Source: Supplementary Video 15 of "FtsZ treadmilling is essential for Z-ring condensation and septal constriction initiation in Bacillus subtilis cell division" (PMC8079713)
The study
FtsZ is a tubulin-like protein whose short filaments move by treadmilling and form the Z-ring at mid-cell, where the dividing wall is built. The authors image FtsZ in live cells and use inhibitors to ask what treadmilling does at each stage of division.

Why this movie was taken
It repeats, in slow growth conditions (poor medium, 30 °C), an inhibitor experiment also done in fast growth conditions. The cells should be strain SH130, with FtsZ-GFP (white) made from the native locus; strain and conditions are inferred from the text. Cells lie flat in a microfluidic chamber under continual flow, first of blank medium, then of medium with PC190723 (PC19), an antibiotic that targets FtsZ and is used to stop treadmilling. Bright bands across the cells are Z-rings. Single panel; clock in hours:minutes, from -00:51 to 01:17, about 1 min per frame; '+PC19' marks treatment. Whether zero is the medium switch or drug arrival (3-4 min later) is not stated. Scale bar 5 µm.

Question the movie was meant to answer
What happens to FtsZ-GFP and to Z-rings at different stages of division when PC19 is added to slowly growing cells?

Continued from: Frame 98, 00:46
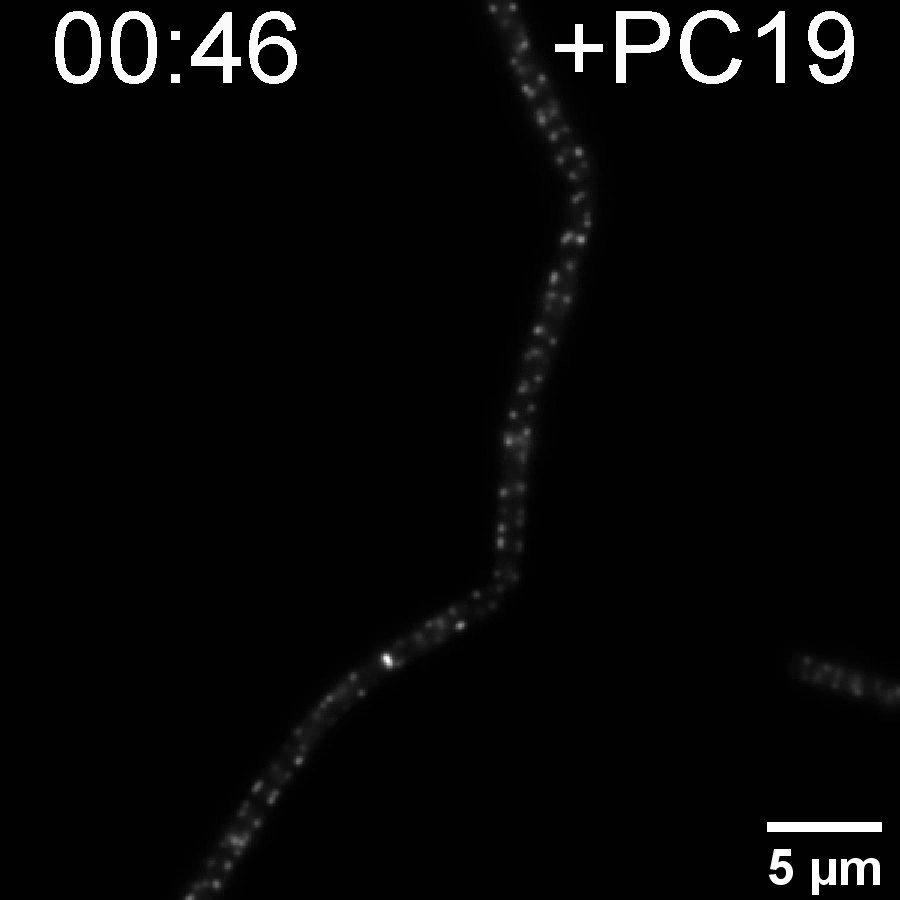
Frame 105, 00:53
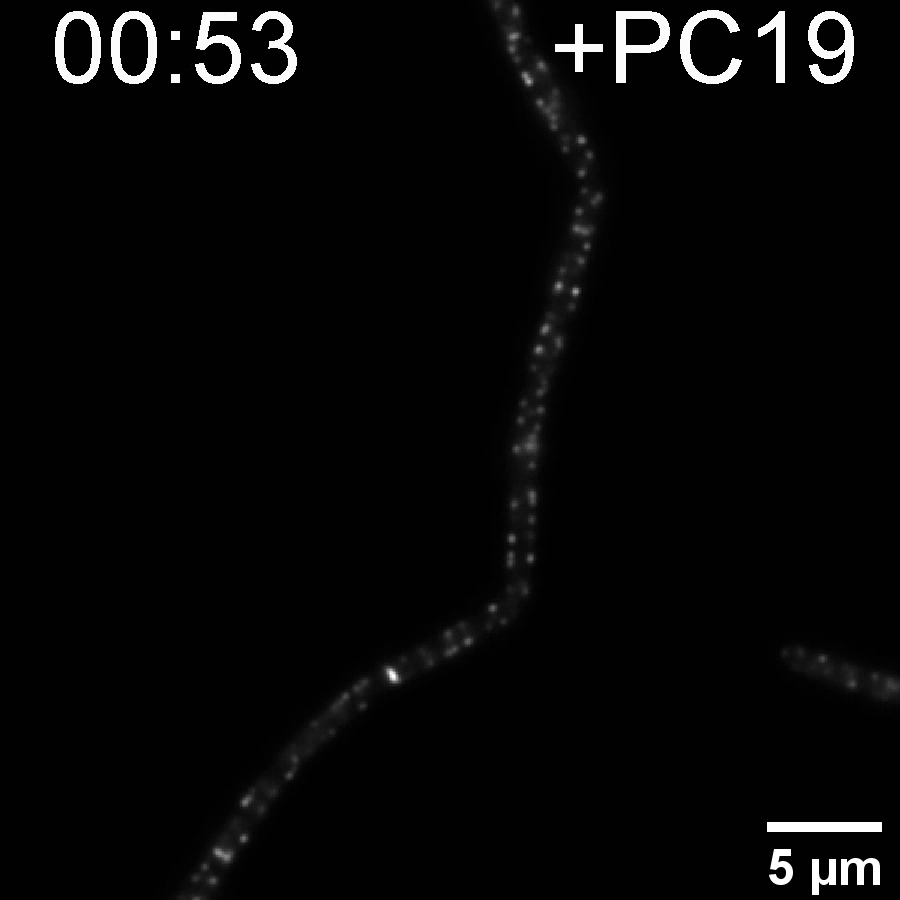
The cells keep elongating under PC19 while their FtsZ stays assembled but unproductive. The distance between the two surviving rings in the third cell's daughters rises roughly 6% in seven minutes, close to the untreated growth rate, yet no new ring condenses in the added length. In the upper cells, the opposed pair and the column of foci below it remain recognisable, though individual foci shift or change brightness. This suggests stabilised filaments that drift slightly on the membrane rather than circulate. The hazy cluster tightens into paired edge foci at 00:49, then is uneven again: FtsZ keeps collecting at this probable next division site but does not condense into a ring.

The oldest ring is still a bright bar of about 0.6-0.7 µm, with no net closure. If it began constricting near -00:07, it has now taken twice the untreated time, so slowed or stalled septal synthesis looks more likely than delayed FtsZ release alone. Its sister is more compact, about 0.85-0.9 µm across instead of 1.0, but lopsided, which could reflect lost or regrouped filaments and does not establish constriction.

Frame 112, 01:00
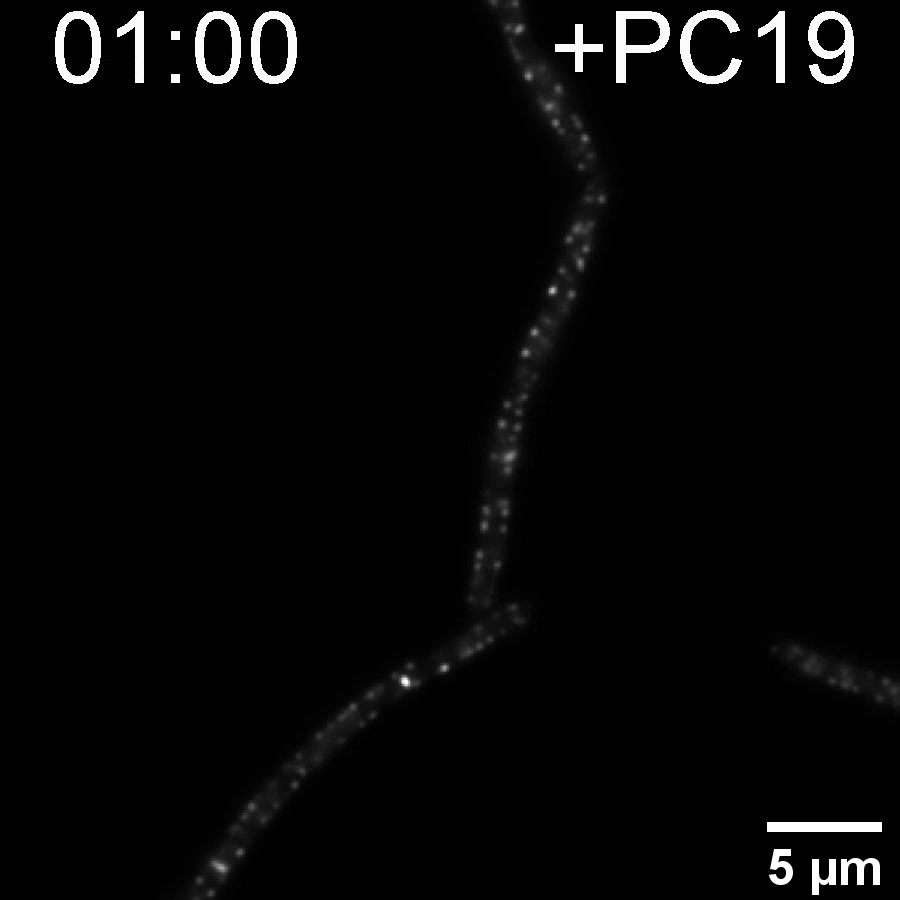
Two neighbouring cells come apart at an old septum while the oldest ring resumes narrowing under PC19. The chain was already bent where the second cell meets the third. By 00:59 the joint gives way, and at 01:00 the two cell ends lie side by side, perhaps still attached at one edge. The cells were probably already divided here when the movie began, since the joint lies about halfway between the original second and third rings. This is therefore late cell separation, not a division completed under PC19. In other work, the hydrolases LytF, CwlS and LytE cut the shared wall (PMC10653849), a step needing no FtsZ ring; bending from growth or flow probably strained the weakened joint.

The oldest ring shrinks from a bar of about 0.7 µm to a rounder spot of less than 0.5 µm, smaller than in any earlier frame and still bright, with a faint focus beside it by 01:00. It is probably near closure rather than stalled. Its sister remains a bright, tilted band of about 0.8 µm, now shorter than the 1 µm it spanned at drug arrival, so it too may be narrowing slowly. Their spacing rises another 6%, so elongation continues without new rings.

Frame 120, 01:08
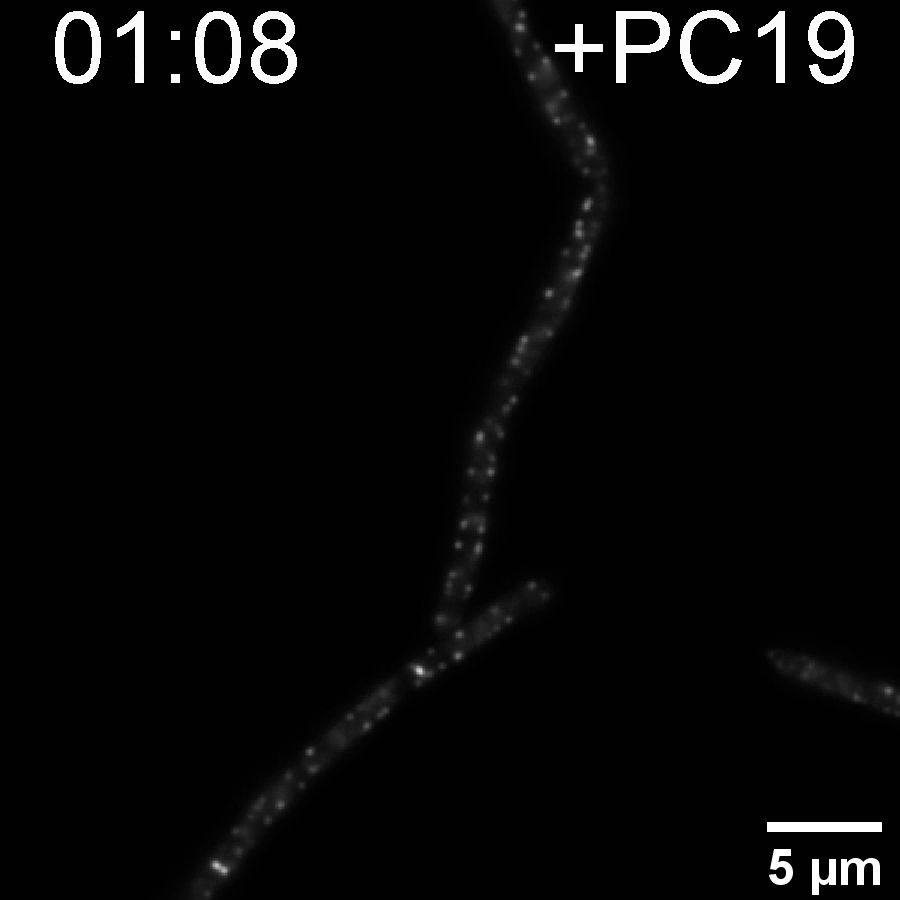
The separated cells now slide past each other, while FtsZ stays scattered and the chain elongates without new rings. The second cell's end travels roughly 3 µm along the third cell's flank in eight minutes, so the edge attachment I allowed at 01:00 has probably been cut. Elongation likely supplies much of the push, since spacing between the surviving rings rises about 7%, close to the untreated rate; flow may add to it.

The oldest ring stays a compact spot of about 0.5 µm until about 01:05, then loses roughly a fifth of its peak brightness in three minutes without widening much. Its septum may be near closure and starting to release FtsZ, as untreated rings did once they had become spots; focus could explain so brief a change, and closure is not shown. Its sister sharpens into a bright two-part bar about 0.8 µm long, down from 1.0 µm at drug arrival, which fits slow constriction, although filaments lost from one edge would look similar. In the upper cells the hazy cluster resolves into paired edge foci, not a maturing ring.

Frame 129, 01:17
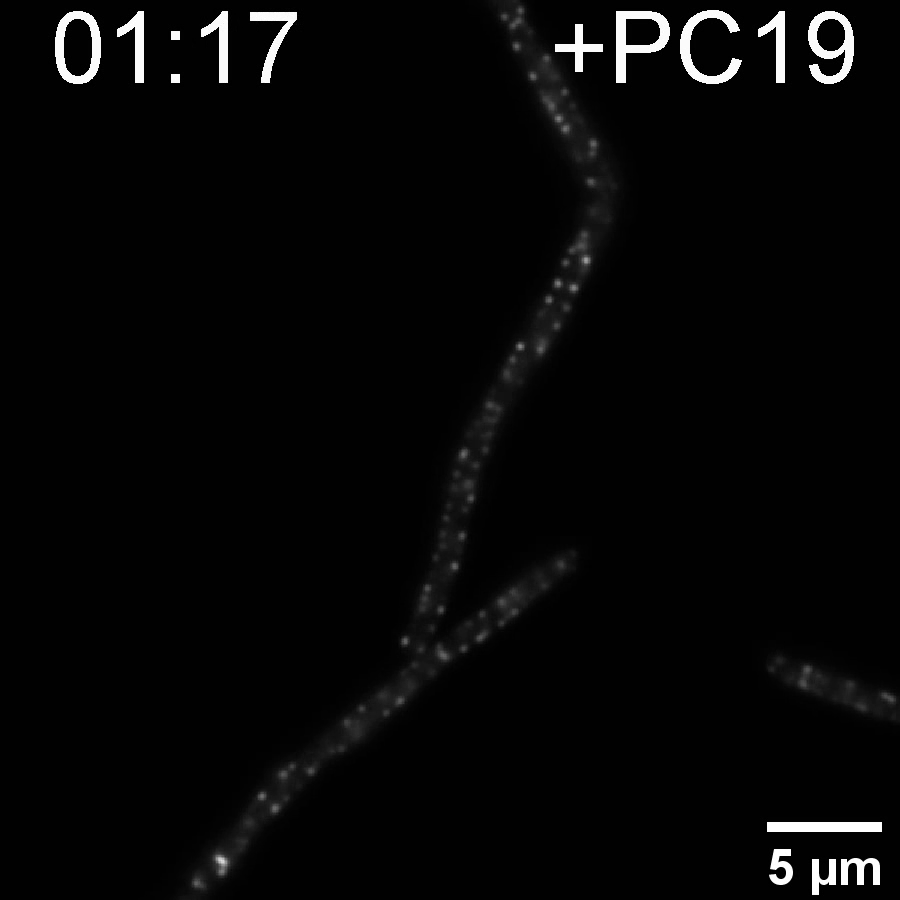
The oldest ring now loses its FtsZ, probably because its septum has finally closed under PC19. In the third cell's upper daughter, the spot that began dimming about 01:05 keeps fading, becomes a dimmer short bar by 01:14, and by 01:17 is barely brighter than neighbouring foci. Untreated septa also went from a compact spot to a fainter, looser bar, but in about 6-8 minutes rather than 12, so release is probably slowed too. If constriction began near -00:07, it took roughly 80 minutes instead of 30: PC19 probably slows constriction without blocking it, and a permanent stall, which I considered at 00:53, now looks unlikely. The ring could also have fallen apart before closing; a membrane or wall label would be needed to tell. The second cell's end slides right up to this site, so contact or a local focus change could add to the late dimming.

Its sister stays bright and lopsided at about 0.75-0.8 µm, without clear narrowing in these minutes, which argues against general bleaching. Their spacing rises about 8%, still near the untreated rate, and the separated ends slide about 3 µm further. Stabilised FtsZ remains scattered in the elongating cells, with no new rings.

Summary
FtsZ-GFP filaments gather at mid-cell into a Z-ring that directs inward septum building, and they disperse when the septum closes. Before drug, three rings shrank to spots and faded, the third cell's first (by -00:21), then the second and the first (by about zero). Constriction took roughly 30 minutes, and daughters condensed new rings, sometimes within minutes. From 00:01 to 00:04 PC19 pulled FtsZ from its diffuse pool into foci along the whole chain, probably stabilised filaments. Some returned briefly to the two newest septa. Young rings in the upper cells broke into clusters by 00:18, and no new ring matured afterwards. In the third cell's daughters, the more advanced ring shortened unevenly from about 1.0 µm to a spot below 0.5 µm by 01:00, then faded between about 01:05 and 01:17, probably on closure. Its sister persisted, ragged at first, and ended as a bar of about 0.8 µm. The cells kept elongating (doubling about 80 minutes, against 70-80 untreated), and two cells separated at an old septum around 01:00.

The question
Partly answered. PC19 scatters FtsZ-GFP, dissolves most young rings and prevents new ones; 00:39 and 00:53, compared with -00:07, show this clearly. An intermediate ring can persist and perhaps narrow slowly. The ring probably already constricting at drug arrival outlasted the other young rings' loss of shape, and its narrowing and fade suggest that constriction can finish without normal FtsZ turnover, though over roughly 80 minutes rather than 30. In other work, PC19 lowered constriction rate by 14-33% and septal synthesis continued (PMC10994842), so this ring is slower than typical. That late-stage conclusion rests on one ring with an uncertain starting point and no septum label, and falling apart would look similar. One-minute sampling cannot show treadmilling stopping, and there is no mock-treated chain for comparison.

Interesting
First, daughters assembled rings before the parental ring vanished (-00:07, first cell), sometimes out of step between sisters. FtsZ supply may therefore not limit assembly; chromosome segregation might set the timing. The overlap is clear, the cause a guess. Imaging FtsZ with labelled nucleoids and replication origins would test it.

Second, the sister ring survived over 75 minutes of PC19 and shortened only about 20%, mostly after 00:45. It may have been crosslinked enough to persist but held too little active septal enzyme to close quickly. When another antibiotic depleted FtsZ, intermediate rings likewise had mixed fates, 29% finishing and 71% failing (PMC7921118). I am confident of persistence, less so of constriction. Imaging FtsZ with PBP2B and a pulse of fluorescent D-amino acid, ranking rings by age at drug arrival, would test this.

Third, PC19-induced foci formed along most of each cell, but FtsZ also collected at particular places: the two newest septa within minutes (00:02-00:06), and later loose clusters about halfway between failed rings and septa, near the expected next division sites (00:33-00:53). Site selection may therefore still act while condensation fails. The positions are clear for a few sites in one chain; the cause is speculative without a DNA label. Mapping FtsZ against nucleoids and septal membrane in wild-type, *minCD* and *noc* cells would test it.

